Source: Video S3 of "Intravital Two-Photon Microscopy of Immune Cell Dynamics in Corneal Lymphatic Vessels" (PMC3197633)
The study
The authors place sutures in the corneas of BALB/c mice so that blood and lymphatic vessels grow in. About two weeks later they image the cornea of the living, anaesthetised, ventilated mouse by two-photon microscopy to watch immune cells and vessels together.

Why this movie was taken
It is a time series of one image plane in a sutured cornea. Alexa 488-labelled anti-LYVE-1 antibody, injected into the stroma 24 h earlier, marks lymphatic vessels (green, 500-580 nm). Red (450-500 nm) is autofluorescence of epithelium, blood vessels and individual cells; some cells also give signal in the green channel. Blue (380-450 nm) is mainly collagen (second-harmonic signal and autofluorescence). Single panel, one image every 11.7 s, 16 min 46 s in total, clock at lower left. No scale bar is visible in the frames seen. An arrow added by the authors marks one cell. The file holds more distinct frames than the stated interval predicts, so part may be repeated or annotated; rely on the clock.

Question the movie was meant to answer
How do individual immune cells behave over time in relation to the labelled lymphatic vessel and its surroundings?

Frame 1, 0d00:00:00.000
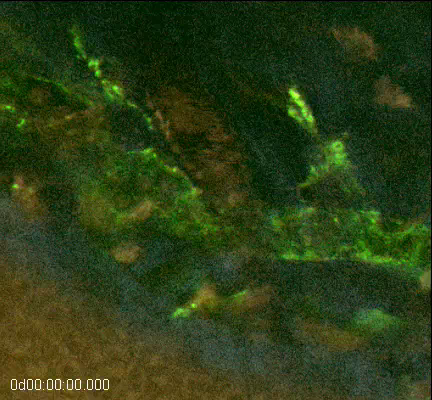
A normally vessel-free cornea has been pushed by two weeks of suture inflammation into growing lymphatic and blood vessels, and immune cells now share the stroma with both. LYVE-1, a hyaluronan receptor on lymphatic endothelium, outlines a broad, irregular lymphatic with side branches. The labelling is patchy, with bright beaded edges around a dimmer interior, as expected if the plane cuts through a thin wall around a lumen; uneven antibody access or endothelial uptake over 24 h could add to the beading. In other tissues, initial lymphatics have loosely joined endothelial cells that let fluid and leukocytes enter and drain toward lymph nodes.

Beside the lymphatic runs an unlabelled, autofluorescent band with fine streaks, probably a blood vessel whose cells move during each scan. Collagen signal fills the stroma, and the broad autofluorescent sheet at its edge is probably epithelium.

Rounded to elongated autofluorescent cells lie scattered in the stroma, and at least one overlaps the lymphatic, though a single plane cannot say whether it is inside. Some carry bright spots in the LYVE-1 channel; these may be macrophages, which can express LYVE-1 or take up antibody, but autofluorescence is possible too. The series will test which cells crawl, stay put or engage the vessel; one frame shows no motility yet.

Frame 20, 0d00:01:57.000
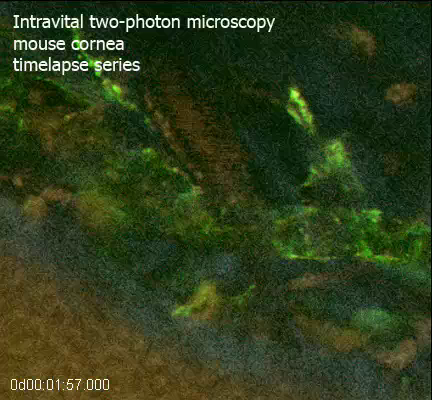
The stroma now shows two populations: immune cells that crawl within two minutes, and others that hold position beside a fixed lymphatic. The clearest mover is an elongated autofluorescent cell that began against a LYVE-1-channel-positive strand below the vessel. It advanced steadily by about one and a half body lengths along the lymphatic's lower side, leaving the strand behind, so that signal belongs to a stationary structure, perhaps a long process of the spotted cell beside it. Such speed fits amoeboid leukocyte migration, in which actin-driven protrusion and rear contraction squeeze a cell through collagen without digesting it. The spotted cell stayed anchored, as a resident macrophage or dendritic cell might.

Near the lymphatic's other end, a small spotted cell sent out, after about 1:10, a thin extension that thickened into an arch reaching toward the vessel's margin; a second cell entering the plane could add to it. Beyond the capillary, another cell became rounder. The elongated cell overlapping the lymphatic faded by about 0:46 and a rounded one just below it by about 1:21. They probably left the plane, but flickering vessel edges suggest small focus shifts, so this is not evidence of lymphatic transport. The blood vessel's fine streaks persist, consistent with continuing flow.

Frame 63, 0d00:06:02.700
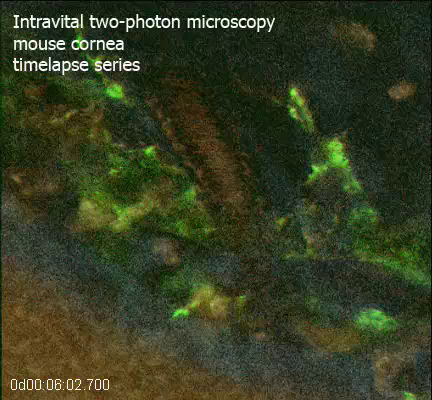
Immune cells keep crawling along the lymphatic's stromal border, though not all the same way. The first mover stretched out, ran on along the vessel's lower side and lingered under its far part from about 2:32. After about 4:17 it turned away from the wall into the stroma and faded by 5:16, so it followed the vessel without entering it. By about 4:29 another elongated autofluorescent cell appeared below the vessel; it moved about one body length in the opposite direction and rounded up by 6:02. Opposed paths argue against bulk tissue drift and fit individual amoeboid crawling, with rounding perhaps marking a pause or turn.

At the lymphatic's margin, a diffuse patch became a lobed crescent after about 3:54, and its vessel-side limb lengthened into the lymphatic's outline. On its stromal side, the arched cell near the lymphatic's other end appeared to reach the patch between about 3:18 and 4:29, just before that end sharpened into a lobe. The crescent is therefore probably more than one immune cell, but one plane cannot place them inside or outside the wall.

The spotted cell's body shifted between bright ends that held position, so "anchored" does not mean inert. The far lymphatic's wall faded gradually, while the side branch brightened and dimmed from one image to the next. The first fits a lasting depth change and the second quick, reversible tissue movement, since endothelial remodelling usually takes hours.

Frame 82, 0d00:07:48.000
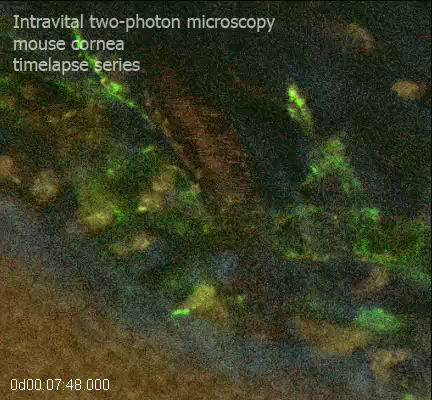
At least two immune cells now appear to make up what looked like one spreading crescent within the lymphatic's outline. After about 7:12 its limb breaks into rounded, bright-spotted autofluorescent bodies, leaving a gap before the broader body at the other end. They may be neighbouring leukocytes rounding or moving apart, although changing focus could also expose separate cells; inside or outside the lumen remains undecided.

Below the vessel, the cell that had rounded up stretches again by 7:12 and crawls a short way along the border, beneath the crescent's broad end. If it is the same cell, its rounding was a pause, as in stop-and-go amoeboid migration. Near the far end, another cell gradually emerges just below the lymphatic wall, through crawling or entry into the plane.

The spotted cell reshapes its body while one bright end stays fixed, as if tethered there. The side branch dims as a thin strand beside the blood vessel sharpens, again more like a focus shift than endothelial remodelling.

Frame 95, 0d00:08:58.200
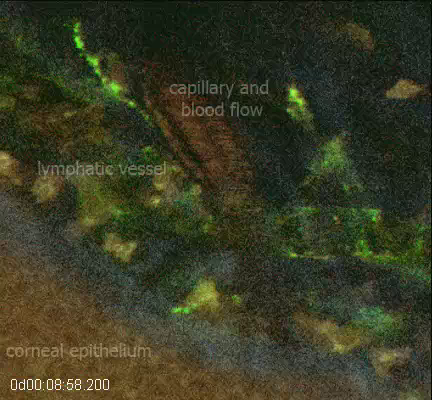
The stromal cell beneath the lymphatic is still migrating, slowly. Between 7:48 and 8:58 it draws its elongated body into a compact form and shifts about a third of a body length in the direction it was already taking. Most of the displacement comes after about 8:34, which fits rear contraction after a pause in amoeboid crawling. The cell under the far wall shrinks steadily and is gone by 8:58, so it probably crawled out of the plane; nothing shows it entering the vessel. The spotted cell pulls in its trailing side while its bright end holds.

Within the lymphatic outline, the separated bodies stay apart from the broader end, supporting more than one cell there.

The authors' labels now confirm the capillary with flowing blood and the epithelium. The beaded strand beside the capillary dims at 8:11 and 8:46 as the side branch brightens, then both reverse. Such quick, opposite and reversible changes mean that the tissue moves in depth between images, perhaps with breathing or pulse, rather than that the endothelium is remodelling.

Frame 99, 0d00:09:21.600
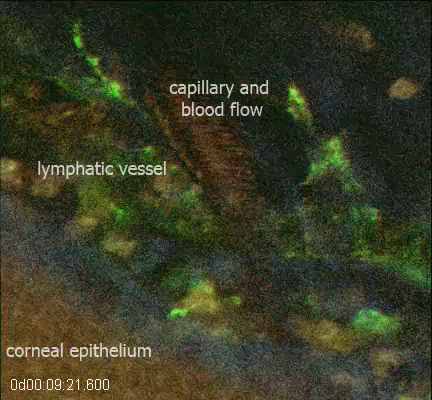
Over these 23 seconds the lymphatic and its neighbours mostly shift in depth together, so little of the change reflects cell behaviour. The beaded strand beside the capillary and the far vessel's wall lines fade while the side branch and a LYVE-1-channel-positive stromal body brighten, far too fast and too coordinated for new receptor or antibody uptake. This plane does reveal some anatomy: the branch now shows two limbs around a dim interior, one running down to the main lymphatic. It is probably a hollow sprout joined to the vessel, although an optical section cannot prove an open lumen.

The stromal cell beneath the lymphatic pauses again, smoothing into a compact oval with almost no displacement, as expected in stop-and-go crawling. Farther out, beyond the capillary, another cell keeps its pointed shape until 9:09, then looks round by 9:21; it may have retracted its ends, or the plane may now miss them. The spotted cell stays in place. Fine streaks still cross the capillary, consistent with continuing flow.

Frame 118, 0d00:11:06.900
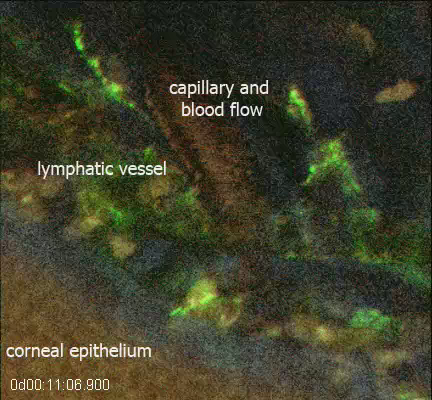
Most immune cells now change shape without going anywhere, remodelling their edges in place. The spotted cell's bright end stays fixed, while a dim body appears beside it after about 9:33, under the tip of the LYVE-1-channel-positive strand, and by 11:06 has a rounded, ring-like outline of its own. It is more likely a neighbouring cell entering the plane or crawling in than a new protrusion of the spotted cell, although the two touch. Beyond the capillary, the cell that had rounded up lengthens, becomes compact around 10:20, then stretches toward the capillary while its far edge barely moves. That fits repeated extension and retraction, with some contribution from depth shifts.

Near the lymphatic's other end, two autofluorescent cells broaden until the gap between them closes by about 10:31. They may be spreading into contact, though overlap in depth would look the same. Within the lymphatic's outline the rounded body near the capillary-side wall and the oval at the margin stay clearly apart. The cell beneath the vessel reshapes from an oval into an upright, compact form with little net travel, prolonging its pause. The lymphatic itself keeps its layout.

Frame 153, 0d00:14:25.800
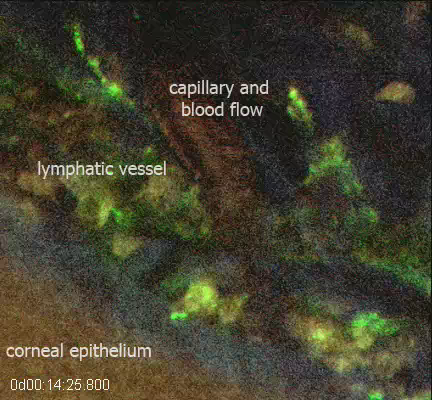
Immune cells are still reshaping more than travelling, while a cluster becomes distinct in the stroma below the far lymphatic wall. There, from about 11:42, several autofluorescent bodies around the LYVE-1-channel-positive body brighten and separate from one another, and they remain at 14:25. At least two of them were already present as dim bodies, so this is partly cells coming into the plane; further leukocytes may also be gathering.

At the lower margin of the labelled lymphatic, an autofluorescent cell brightens and spreads beside a LYVE-1-positive patch by 12:17 and becomes compact. After about 13:15 its bright part narrows while a dimmer body remains around it. It may be squeezing along or across the wall, but one plane cannot show entry. The stromal cell beneath it spreads sideways until about 13:50, then contracts with little net displacement, so its pause is an active one. Beyond the capillary, the far cell withdraws its extension.

Beside the spotted cell, the rounded body is clearly separate from 11:42, so it is probably a neighbouring cell. The spotted cell's bright end still holds.

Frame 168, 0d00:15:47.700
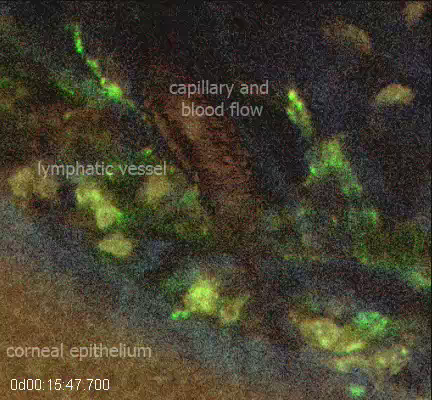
The leukocyte at the lymphatic's lower margin becomes active again. By 14:49 a second, rounded lobe has filled in on its side toward the cells near the lymphatic's other end. The dim gap between the two parts then closes, so that by 15:47 one stout, diagonal body lies beside the LYVE-1-positive patch with only a slight waist. A contractile cell drawing its parts together could look like this, but so could two cells pressed into contact, and entry remains unproven.

Beneath it, the paused stromal cell pushes a pointed end along the border, away from the far wall, by about half a body length between 14:25 and 15:00. Its rear follows only partly, so the body's centre moves about a quarter of its length and then stops: a short protrusion more than a full step.

The cluster persists below the far wall, its rounded bodies blending into elongated ones, perhaps cells spreading against each other. Near the lymphatic's other end, two rounded cells sharpen late, probably by entering the plane. The side branch brightens again until about 15:36, so some of these changes in sharpness are optical. The spotted cell's bright end still holds.

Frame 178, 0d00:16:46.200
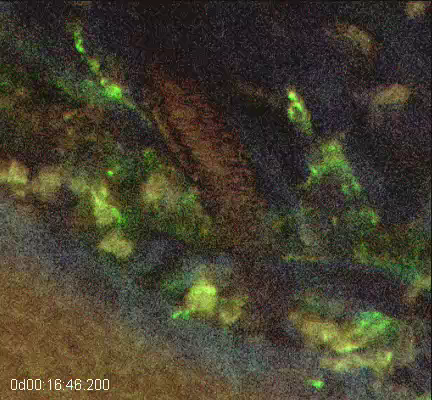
Several immune cells remain motile to the end, some crawling and others reshaping at the lymphatic margin. Below the far-wall cluster, a small LYVE-1-channel-positive body sits still until about 16:00, then glides along the epithelial side by about three of its own lengths in 47 seconds. Its stationary surroundings rule out bulk drift; it may be a small cell or the labelled part of a larger, dimmer migrating leukocyte.

Near the other end of the lymphatic, the two rounded cells separate after about 15:59 as the outer one moves away. The stout margin body beside them narrows: its upper part thins and a dim extension reaches toward the pair, while its lower part stays beside the LYVE-1-positive patch. This could be protrusion or a neighbour entering the plane; transit into the lumen never becomes demonstrable. The stromal cell beneath turns lumpy with little travel, and the spotted cell's bright end still holds.

Over nearly 17 minutes, then, cells crawled, paused or stayed anchored individually around a lymphatic whose layout remained stable.

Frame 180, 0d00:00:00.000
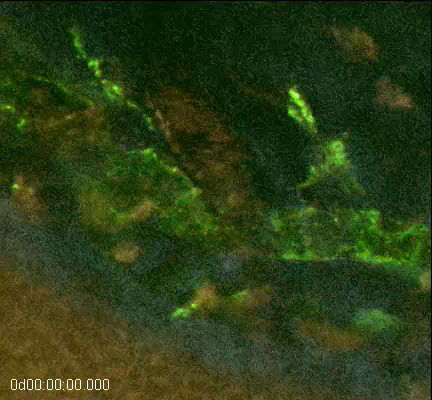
The clock has returned to zero, so the cells did not jump back: the recording is replaying, and no new biology happens here. Setting start beside end does show the net outcome of 17 minutes. The beaded strand beside the capillary and the side branch hold their places, while the immune cells around them are rearranged, so the lymphatic is a stable scaffold on this timescale. The spotted cell keeps its bright end, but the LYVE-1-channel-positive strand on its other side has shortened to its tip, where a rounded autofluorescent body now sits. The two cells beyond the capillary stay close to where they began, though one has changed orientation.

The far lymphatic's wall has lost about half of its label above background, whereas the side branch has kept or gained its own. A net depth shift fits that better than uniform bleaching or receptor loss. Cells at the lymphatic margin and in the cluster below the far wall stand out more at the end, but the image background also rises, so brightness alone does not show more cells. In the cluster, the LYVE-1-channel-positive body and a dim autofluorescent neighbour were already there at the start.

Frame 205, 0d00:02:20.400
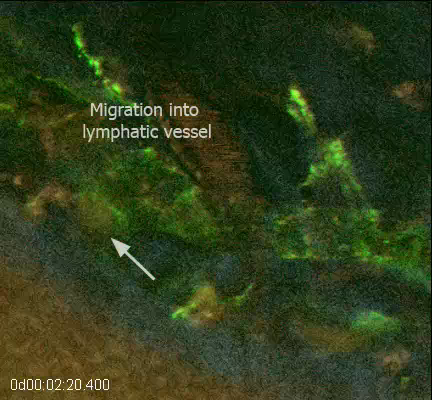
The replay returns to the opening minutes, with the authors now marking a cell at the lymphatic's margin as one migrating into the vessel. Their arrow points to the vessel-facing edge of a broad, diffuse autofluorescent patch that shows almost no net advance here. An elongated body on its vessel side fades by 0:46, and by 2:20 a LYVE-1-positive edge stands out along the same side. That arrangement fits a leukocyte pressed against the wall before entry, but it may partly reflect depth shifts, and this interval does not show a crossing. In other tissues, dendritic cells follow CCL21 through CCR7 to lymphatics and squeeze through loosely overlapping endothelial flaps (PMC3856852); on cultured lymphatic endothelium they pause for 3-15 minutes at the crossing site first (PMC11294460).

The patch is probably the one that later sharpens into the crescent, and here it sits at the margin rather than inside the outline.

On the stromal side, the small spotted cell near the lymphatic's other end stretches out after about 1:10 and by 2:20 arches to within a short distance of the patch. A second leukocyte may therefore be approaching the same stretch of wall.

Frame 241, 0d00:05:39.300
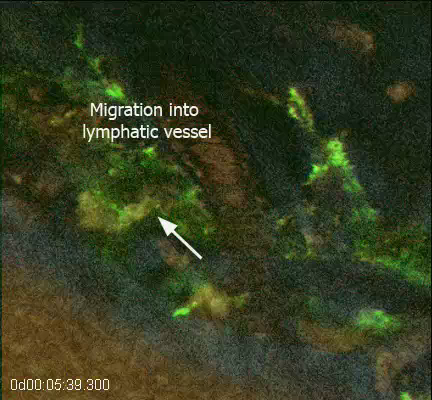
The marked leukocyte now advances a narrow limb from the lymphatic's margin into its outline. At 3:54 only a blunt front stands beyond the diffuse patch; by 4:29 it is a limb, which then lengthens and curves inward, and by 5:39 its tip has advanced about a body length. A LYVE-1-positive streak lies where the limb leaves the margin, as expected if the cell is squeezing past lymphatic endothelium. An elongated body lay along this same path until 0:46, so a cell returning to the plane could contribute, but the front moves forward step by step. The advance begins while the beaded strand is nearly steady, so real protrusion is likely; depth shifts may sharpen the limb.

The broad mass behind is probably not all the same cell. The diffuse patch does not dim as the limb grows, so the limb is not simply the patch emptying forward. On its stromal side, the arched neighbour appears to close on the patch between 3:18 and 4:29, and a bright lobe then forms at that end. The crescent may therefore be the migrant, a newly arrived leukocyte and a stationary diffuse structure lying together.

Entry fits the authors' label, but the plane cannot show whether the tip is inside the lumen.

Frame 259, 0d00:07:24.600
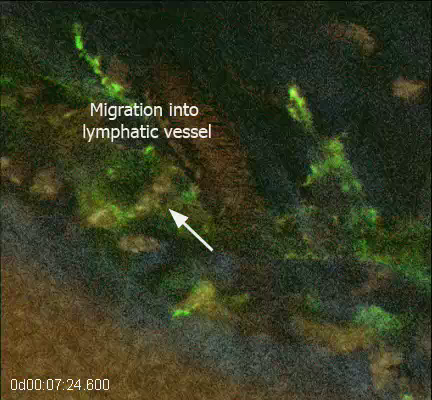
The marked leukocyte moves forward as a whole, so it now travels rather than just stretching. Its front extends across the lymphatic's outline toward the capillary-side wall and broadens from about 6:49, while the part behind thins to a narrow neck beside the LYVE-1-positive streak. This shape fits contents, possibly including the nucleus, being pushed through a tight endothelial gap by rear contraction. The beaded strand brightens early, marking a depth shift, but then stays fairly steady while the redistribution continues, which favours real movement.

Behind the neck, the bright lobe on the stromal side draws down into a small oval at the margin by 7:24, and the diffuse patch above it keeps its earlier brightness. The oval could be the migrant's rear, but it is more likely the neighbour that reached the margin earlier, now lying end to end with the migrant. The migrant has therefore probably almost cleared the margin, although the lumen is still not resolved.

Below, the stromal cell rounds, then elongates and crawls about one body length along the border without following the migrant inward.

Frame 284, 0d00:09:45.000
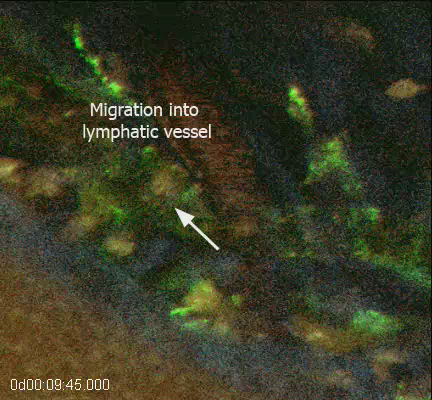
The marked leukocyte appears to finish its squeeze by pulling in its tail. By 7:36 the narrow neck has parted near the LYVE-1-positive streak, leaving a front body with a short, bright-tipped tail pointing back to the margin. The tail shortens through 8:58, and by 9:45 the cell is compact and round near the capillary-side wall. This fits myosin-driven rear contraction and recoil once a tight gap is cleared. The tail's final loss coincides with the depth shift near 9:21, so its timing is uncertain.

The oval stays at the margin and the diffuse patch above it is as bright as at the start, so neither was part of the migrant. The oval is probably a neighbouring leukocyte and the patch a stationary structure, perhaps a cell or vessel wall slightly out of plane.

The rounded cell is not swept away. In inflamed mouse ear skin, most dendritic cells inside lymphatic capillaries alternate crawling with arrest (PMC6440485), but lumen position is still inferred here. Below, the stromal cell compacts while advancing along the border until about 9:09, staying outside.

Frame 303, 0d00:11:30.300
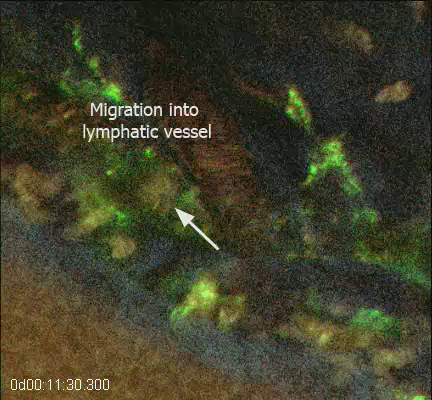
The marked leukocyte has stopped advancing and now rests inside the lymphatic's outline near the capillary-side wall. It stays within about half a body length of its 9:45 position, compact through 11:06, and neither returns to the margin nor drifts along the vessel. That suits a cell adhering to or probing the inner endothelium after entry, though a cell lying against the outer wall would look similar. Its broad, dim look at 11:30 coincides with the beaded strand fading and the side branch sharpening, so depth shift is likelier than spreading.

The oval at the margin brightens behind the LYVE-1-positive streak without crossing it. Near the lymphatic's other end, two immune cells close their gap by about 10:31 and form a lobed arch, while the migrant and the oval stay apart.

Beside the spotted cell, a rounded body becomes distinct by 11:06, supporting a neighbour rather than a protrusion. The stromal cell below turns upright but stays outside.

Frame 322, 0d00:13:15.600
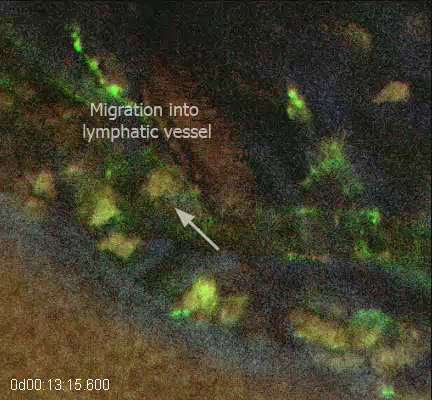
The marked leukocyte remains parked inside the lymphatic's outline, so its advance has been followed by more than three minutes of little net travel. It looks broad and dim around 12:28-12:52, when the side branch is sharp, but compact and brighter at 11:42 and 13:15, when the far vessel's wall lines are visible. Because its position at those two comparable depths is almost the same, its apparent swelling is probably optical. Staying put suits adhesion to the endothelium, though its position in the lumen remains inferred.

The cell at the margin changes more convincingly. It is broad and two-lobed at 12:05, then draws into a compact wedge against the LYVE-1-positive streak, and by 13:15 stands taller, tapering into the vessel's outline. It may be probing the wall for its own entry, but it has not crossed; its lost lobe could be a neighbour leaving the plane.

The stromal cell below spreads sideways into points without travelling. Near the lymphatic's other end, the arched pair resolves into separate rounded cells, so their contact was brief or only apparent.

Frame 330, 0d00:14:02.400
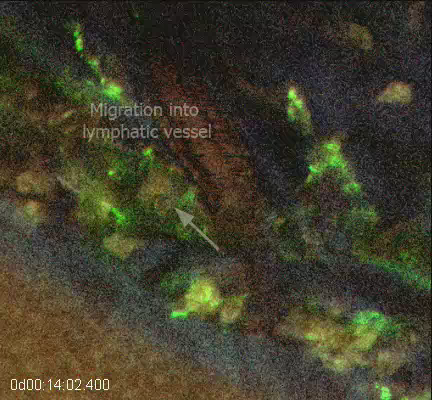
The leukocyte at the lymphatic's margin is spreading along the wall or shifting in depth, while the migrant ahead of it stays parked. By 13:27 the margin cell's compact wedge gives way to a broader, dimmer body with a bright part beside the LYVE-1-positive streak. The far wall lines return at 13:50, roughly matching the 13:15 depth, but the wedge does not, so the whole tissue's movement alone does not explain the change; the cell may have flattened or partly left the plane. By 14:02 a faint extension leads from it toward the rounded pair, though a neighbour could contribute. Only the bright part has narrowed, and the cell has not crossed.

The migrant keeps its place at 13:50; its broad, dim look at 13:39 and 14:02 accompanies a sharper side branch, so it is probably optical. The pair's upper cell shifts a fraction of a body length away from the margin cell. Below, the stromal cell draws in its points by 14:02, another shape change with little travel.

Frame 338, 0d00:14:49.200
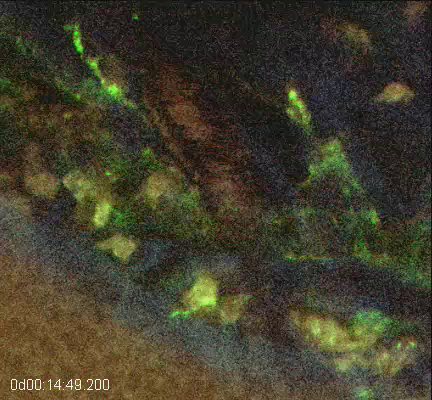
The leukocyte at the lymphatic's margin divides its bulk into two parts but does not enter the vessel. From 14:14 its bright part draws into an upright oval outside the LYVE-1-positive streak, while by 14:37 the faint extension fills into a rounded second lobe facing the neighbouring cells. Part of this precedes the clearest depth shift, so some real reshaping is likely, but the lobe could be a separate cell, and a bright part that returns within about half a minute may simply have left the plane for a while.

The upper cell of the rounded pair reverses and edges toward that lobe until they nearly touch, as its partner fades. The migrant sharpens in the same spot as the side branch dims, supporting optical swelling and continued arrest.

The stromal cell below becomes compact by 14:25, then by 14:49 extends a point along the border, away from the far wall. This is probably a leading protrusion, but the body's centre has barely moved, so the cell is still feeling its way rather than crawling.

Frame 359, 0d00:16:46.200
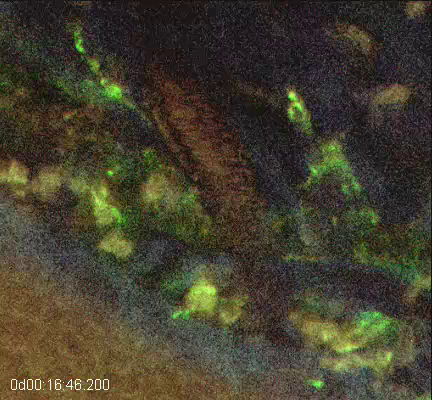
The margin leukocyte pulls its two parts together, then stretches again, still without crossing beside the migrant, which has now stayed parked for about seven minutes. From 15:00 the dim gap between its lobes fills, and by 15:47 the upper lobe has been drawn toward the part at the LYVE-1-positive streak, making one stout body. That concerted shift fits one contractile cell, though two cells pressed together could look alike. By 16:46 it narrows, and a dim strand again spans toward the rounded pair, whose outer cell has moved off by about half a body length.

Below, the stromal cell mainly pulls in its trailing side while its pointed end barely advances, so its protrusion does not become another crawl.

The small LYVE-1-channel-positive body again starts its glide only after 15:59 and covers about three of its own lengths, real migration amid steady surroundings.

Overall, the replay supports one probable entry, with neighbouring cells engaging the same wall without following; because lumen position was never resolved, that entry rests on the sequence of protrusion, squeeze and tail retraction.

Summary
Two weeks of suture inflammation have given this cornea lymphatics, which offer immune cells a way out, and a blood capillary, which probably brings cells in and still shows flow. Around a lymphatic whose layout stayed stable for 16:46, leukocytes behaved individually. One crawled about one and a half body lengths beneath the vessel by 1:57, lingered under its far part, then turned away after about 4:17. Another crawled in steps from about 4:29 to 9:09, then mostly paused and reshaped, and stayed outside.

The marked cell advanced a narrow limb from the margin into the lymphatic's outline between about 3:54 and 5:39. It thinned to a neck by 7:24, which parted at 7:36; its tail shortened through 8:58, and by 9:45 it was compact near the capillary-side wall, where it stayed. Protrusion, squeezing and tail retraction fit amoeboid passage through a gap in the endothelium. The broad patch behind it never dimmed, so it was mostly not the migrant. A second leukocyte, which had arched in from the stromal side and apparently reached this margin between 3:18 and 4:29, probably became the oval left there; the margin cell that kept reshaping after 11:30 without crossing is probably the same one. Quick, reversible depth shifts account for much of the changing wall and cell brightness.

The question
The movie answers this partly. It clearly shows that immune cells act independently: some crawl and pause along the vessel (0:00-4:17, 4:29-9:09), one keeps a fixed end throughout, and others reshape at the margin (11:30-16:46). One cell probably enters the lymphatic, supported by its advance at 3:54-5:39, neck at 7:24-7:36, tail retraction at 7:36-8:58 and later arrest (9:45-16:46). The entry itself is not proven, because one plane with moving depth cannot separate inside the lumen from above or below it, neighbouring cells overlap, and a body lying on the same path at the start left the plane by 0:46. Nor does the movie identify cell types or show transport along the vessel.

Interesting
The migrant and a second margin cell both engaged the wall beside the same LYVE-1-positive streak. This could be a preferred entry site with looser junctions or local CCL21; elsewhere, dendritic cells cross lymphatic endothelium mostly where several cells meet and CCL21 is released (PMC11294460). Confidence is low, with one probable entry and no crossing by the second cell. Repeated volume imaging, then VE-cadherin and CCL21 staining of the same site, would test it.

After its apparent entry, the migrant stayed parked for about seven minutes instead of being carried away. Arrest is common for dendritic cells inside lymphatic capillaries of inflamed skin (PMC6440485), so it may adhere to endothelium where lymph flow is weak. Arrest is fairly certain, but its position in the lumen is not. Fast z-stacks with a luminal tracer, with and without integrin or ROCK blockade, would help.

The spotted cell below the vessel kept one bright end fixed while the body beside it changed and a strand on its other side shortened. It may be a tethered, matrix-sampling macrophage or dendritic cell. The fixed end is clear, but the cell's identity is uncertain, and part of the change was probably a neighbouring cell. A macrophage reporter mouse, with isotype-control antibody to test uptake, would decide.

